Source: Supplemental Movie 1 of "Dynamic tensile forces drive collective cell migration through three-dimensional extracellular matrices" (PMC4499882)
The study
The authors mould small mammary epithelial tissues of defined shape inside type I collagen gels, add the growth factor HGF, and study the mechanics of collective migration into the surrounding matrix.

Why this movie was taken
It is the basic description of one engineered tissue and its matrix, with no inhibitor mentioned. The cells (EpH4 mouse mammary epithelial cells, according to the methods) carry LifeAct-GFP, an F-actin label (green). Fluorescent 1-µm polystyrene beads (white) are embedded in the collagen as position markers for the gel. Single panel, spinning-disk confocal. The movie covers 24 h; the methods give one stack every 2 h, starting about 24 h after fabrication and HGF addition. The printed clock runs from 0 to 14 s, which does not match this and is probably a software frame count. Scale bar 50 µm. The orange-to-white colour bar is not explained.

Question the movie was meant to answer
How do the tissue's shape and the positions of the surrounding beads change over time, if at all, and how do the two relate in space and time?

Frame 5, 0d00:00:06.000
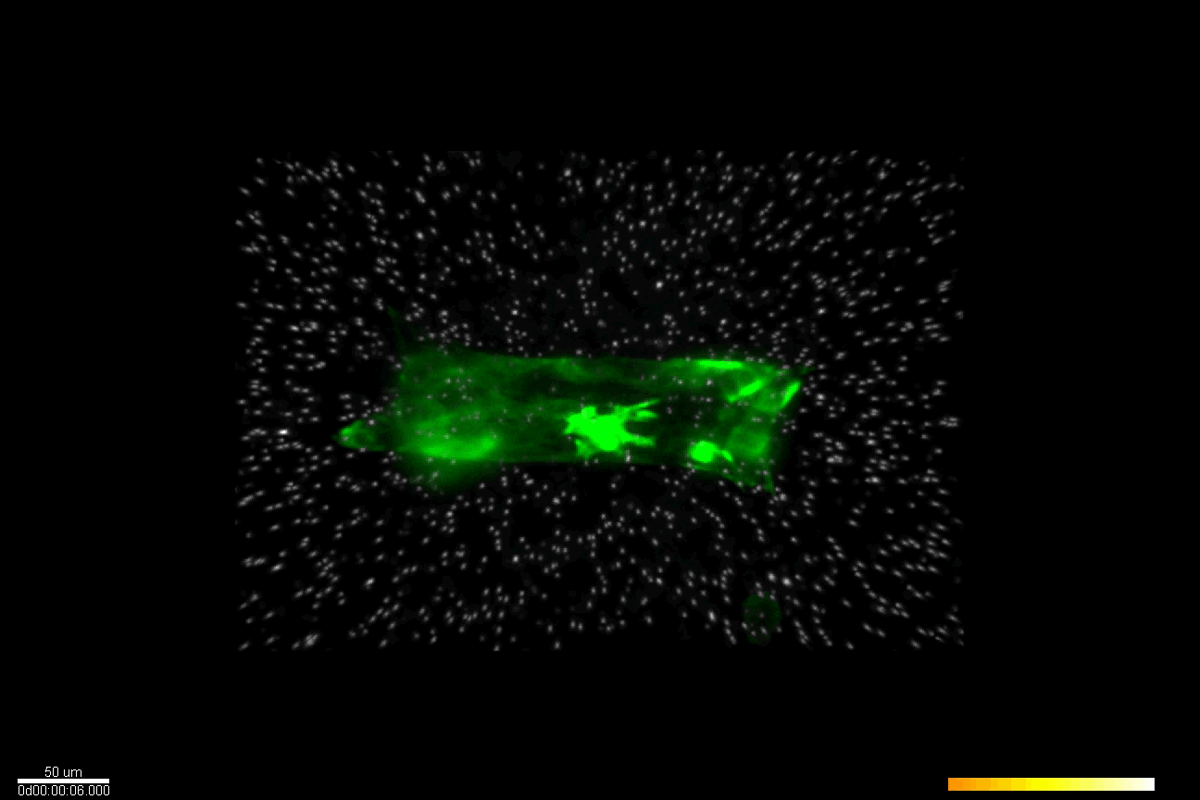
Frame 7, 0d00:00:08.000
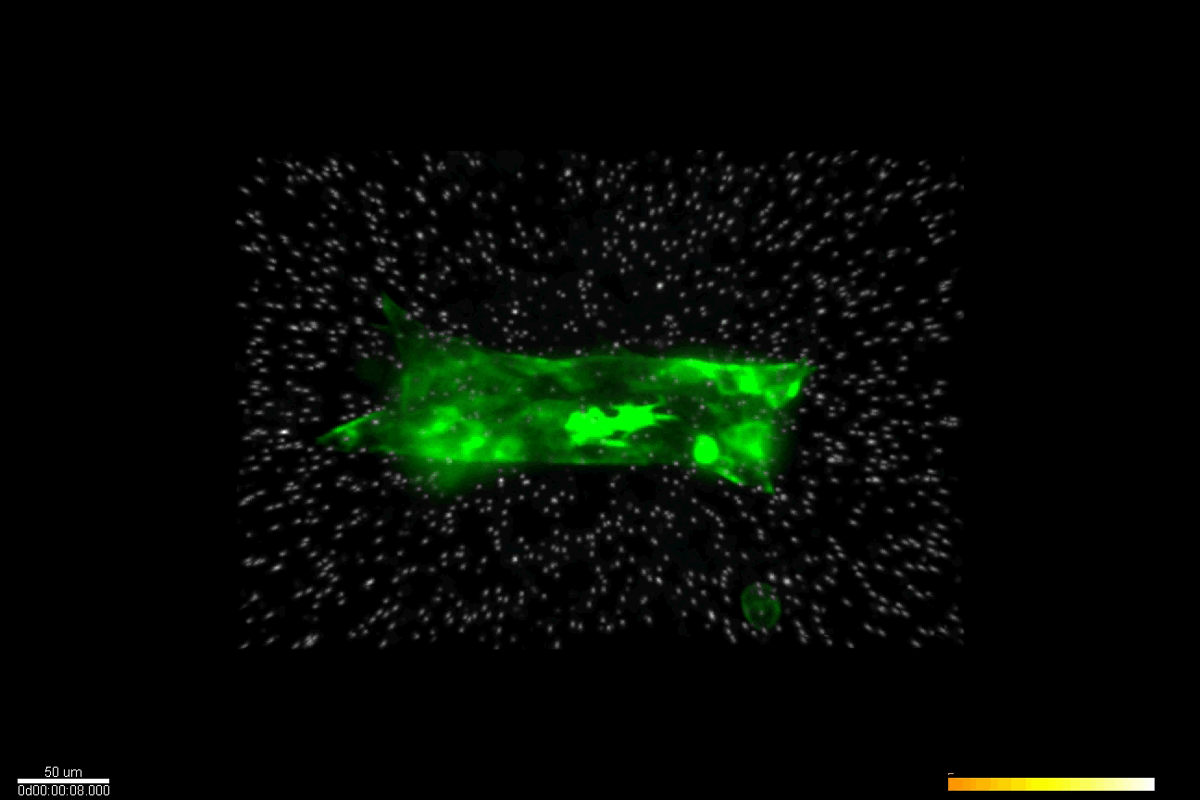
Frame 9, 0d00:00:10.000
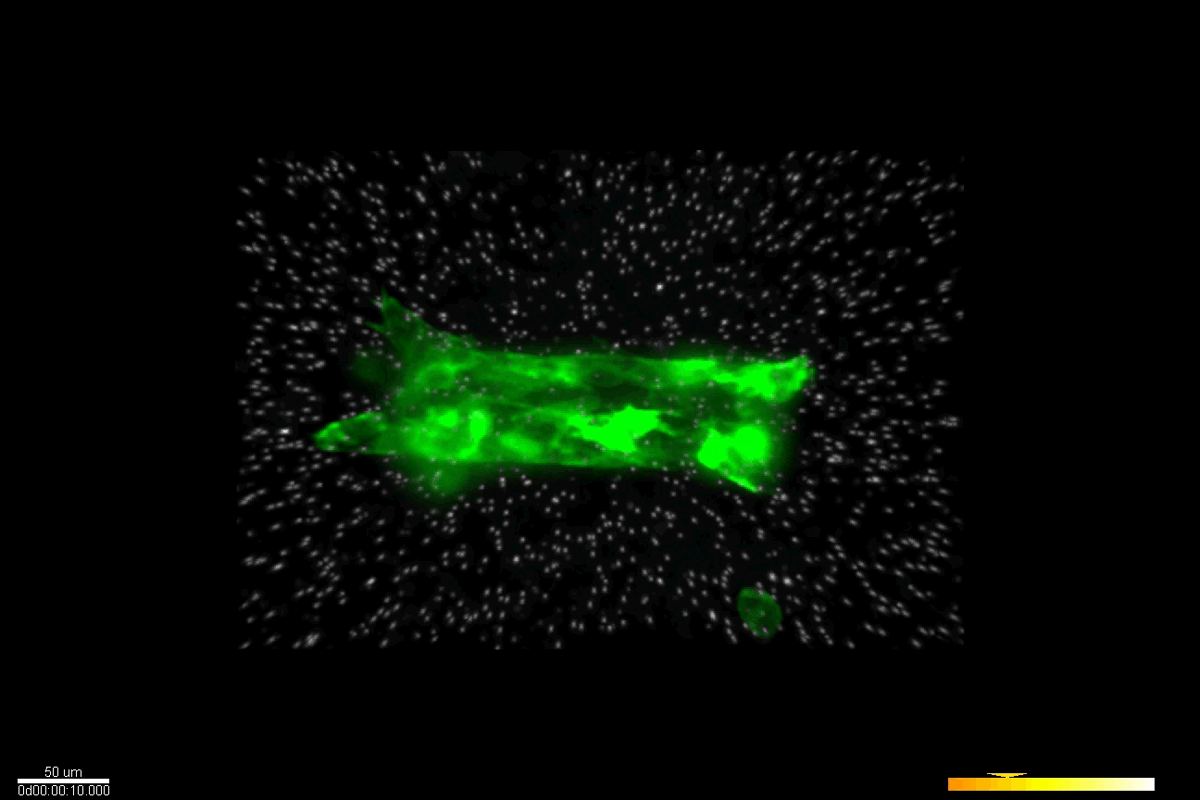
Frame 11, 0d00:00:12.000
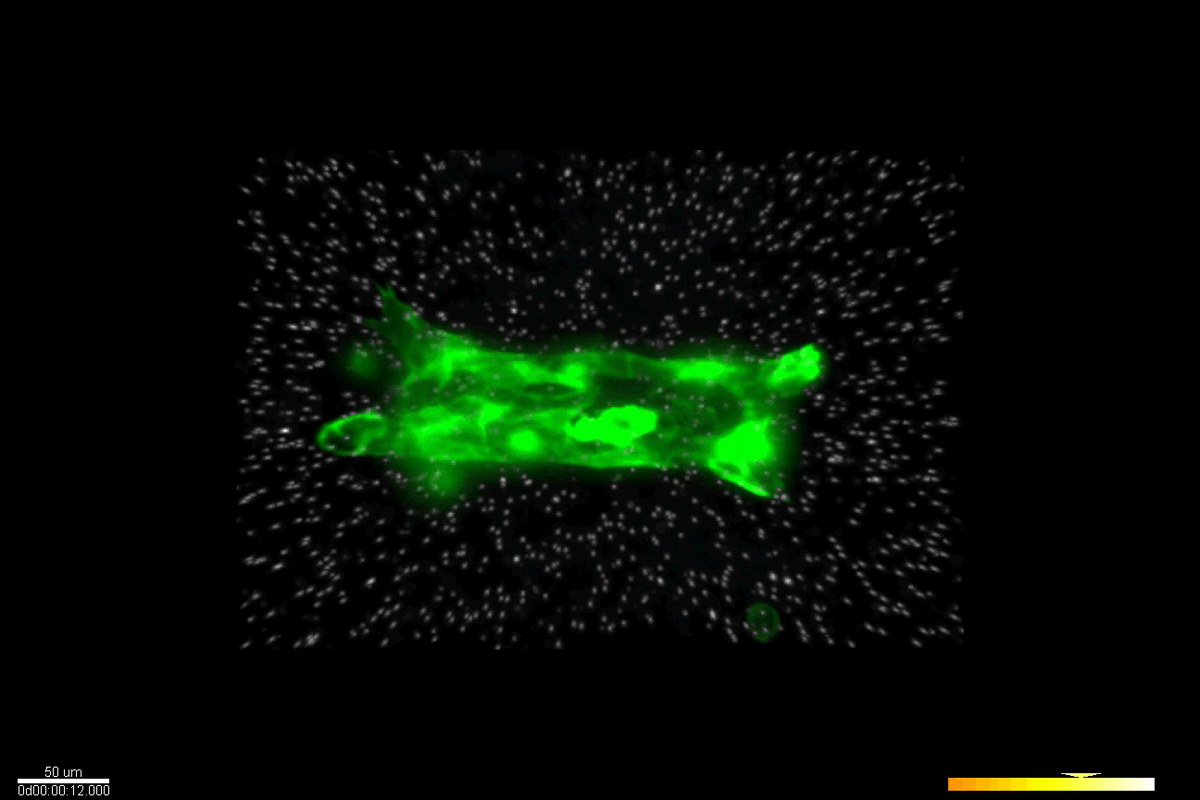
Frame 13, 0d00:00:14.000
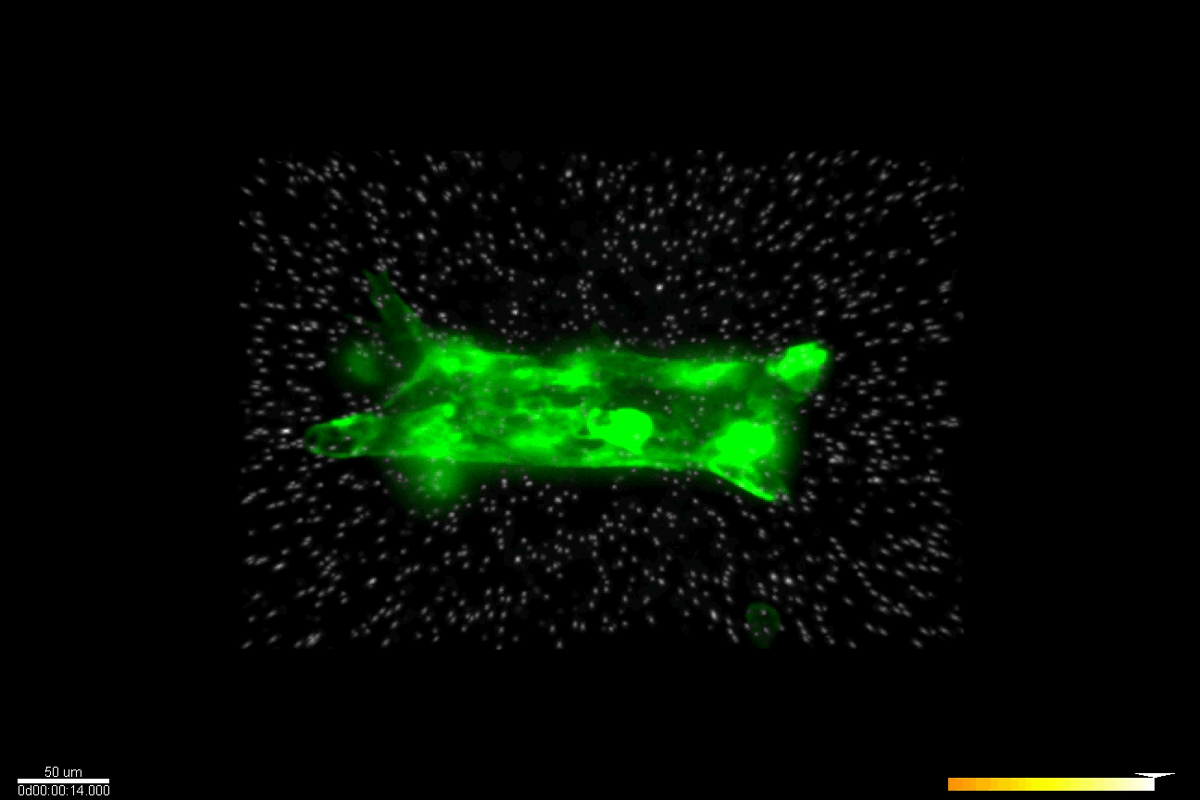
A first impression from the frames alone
Matrix strain reaches a plateau and does not recoil while the tip keeps extending, retracting and re-extending. Seen: in the notes' measurements, end beads approach each other by about 2.4 µm by clock 8, then stay within about 0.2 µm to clock 14. Over that time the tip retracts about 6 µm (11 to 12) and re-extends about 7 µm. Established: collagen can be plastically rearranged by cell pulling, and myosin tension can also hold strain steady. Inference: net pull may be an early, saturating phase, with later invasion using a matrix that is already locked or stiffened. Strain would then not simply scale with protrusion.

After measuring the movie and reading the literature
Gel pulling slows, and one tip briefly withdraws
Beads in the gel are pulled toward a small mammary tissue fast at first and slowly later, levelling off at one end but not at the other, and when one tip drew back about 5 µm the gel did not visibly spring back, though the expected spring-back was too small for this movie to rule out.

Three tests the finding needs cannot be run here: tissue lysis, fibre imaging, and 3D tracking every few minutes. What follows is one tissue, one tip withdrawal, 2-h steps.

As this block of mammary cells invades its collagen gel, the gel is drawn in from both ends, mostly early. Of 89 beads at the ends, 79 moved inward by over 0.3 µm by clock 8. Bands just beyond the ends approached by 2.8-3.0 µm, near the reader's 2.4 µm. Afterwards the ends differ. On the left, the first-invading end, 16 of 45 beads went further in, 7 went out and 22 stayed; pull measured locally at that tip is flat from clock 9. On the right 28 of 44 kept moving in and none went out. So there is a plateau at one end, not at both. The 0.2 µm constancy holds only for far beads and lies below the frame jitter.

The left tip really withdraws, by 5.4 µm between clocks 11 and 12, and returns. Of 24 beads near it, none moved outward by more than 0.15 µm. Recoil of 0.25 µm would probably have been seen (z = 2.6), but early coupling predicts only 0.15 µm (z = 1.6), so 'no recoil' is weak.

Does strain decouple from invasion? Mixed. Tip advance also slows, 54 µm then 7.5 µm, and left beads step with the left tip (r = 0.77). The overall r of 0.98 proves little, since any slowing curve gives it. At the right end beads moved in 0.95 µm before the tip advanced, and steps do not correlate (r = -0.29). Whether the gel is locked or simply held under tension is untested.

Movie 2, one cohort: a 10 µm withdrawal without clear recoil, but no early plateau.

The paper covers part. Fig. 2e plots a withdrawing cohort whose most displaced bead holds while others dip and recover. Fig. 5a,b show end-focused pull, and fibres aligned before migration, agreeing with pull ahead of protrusion. All five main figures and Fig. S3 were viewed; none plots saturation or residual strain. The nearest paper I opened, PMC8115695, shows mammary branches going back and forth while strain accumulates and mostly persists after actin disruption.

Verdict: early-fast, late-slow pulling and a real tip withdrawal; levelling-off at one end only; locking undecided. The scale change of the rendered view keeps small late displacements uncertain. Low interest.

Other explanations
1. Early saturation with collagen locking (the reader). For: left-tip local pull flat from clock 9; 0 of 24 local beads recoil by over 0.15 µm; right-end pull precedes protrusion; plasticity known in such gels (PMC8115695, PMC5635002). Against: 28 of 44 right-end beads keep moving in; invasion slows too; no plateau in Movie 2; no release test. About 25% as main cause.
2. Drift, scale change or depth motion in a rendered projection shaping the curve. For: global scale change, with edge beads carrying over half the approach. Against: the displacement map converges on tissue ends and corners, as in Fig. 1b and the mean map of Fig. 5a. About 20% as main cause.
3. Missed recoil (too small or briefer than 2 h). Not excluded: expected 0.15 µm gives only z = 1.6. This limits the test and is compatible with each reading above.

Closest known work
Nearest, PMC8115695 (opened by passages): human mammary organoid branches in collagen go back and forth while net bead displacement accumulates; beads alternate pull and relaxation; after cytochalasin only a small fraction of deformation is released, so mostly plastic. Same: mammary tissue, collagen, beads, strain kept through tip back-and-forth. Differs: finer sampling, release test done, steady rise and not a plateau. Left as new: only a possible early levelling-off at one end of one tissue, cause untested.
PMC5635002 (opened): collagen bundles between cell pairs plateau in about an hour and become permanent. Single cells.
PMC7192581 (opened): most tumour spheroids raise contraction monotonically. No tip analysis.
PMC6946139 (opened): endothelial sprout retraction with matrix motion at seconds to minutes.
PMC7854660 (opened): 24 h deformation around spheroids; residual deformation left as future work.
PMC6472805, PMC6414652: abstracts only; irreversible remodelling; stretch and recoil.

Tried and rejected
My first reading, that pull and invasion stay coupled throughout, is narrowed: generic decelerating curves give the same r (0.95-0.98), and the right end does not step with its tip (r = -0.29). An off-midline bead band and wrong tip windows were replaced in a check. Similarity correction was set aside as the main measure because far beads also deform; it weakens the late creep. The raw end-strain dip at 11-12 (-3.49 to -3.21 µm) is also present in edge beads (-2.23 to -1.91) and absent locally, so it is jitter. Late correlations with the tip are weak or absent for several left-tip bead sets (r 0.51, -0.07, 0.35, 0.58; 0.27). No repeated frames; two clock steps missing.

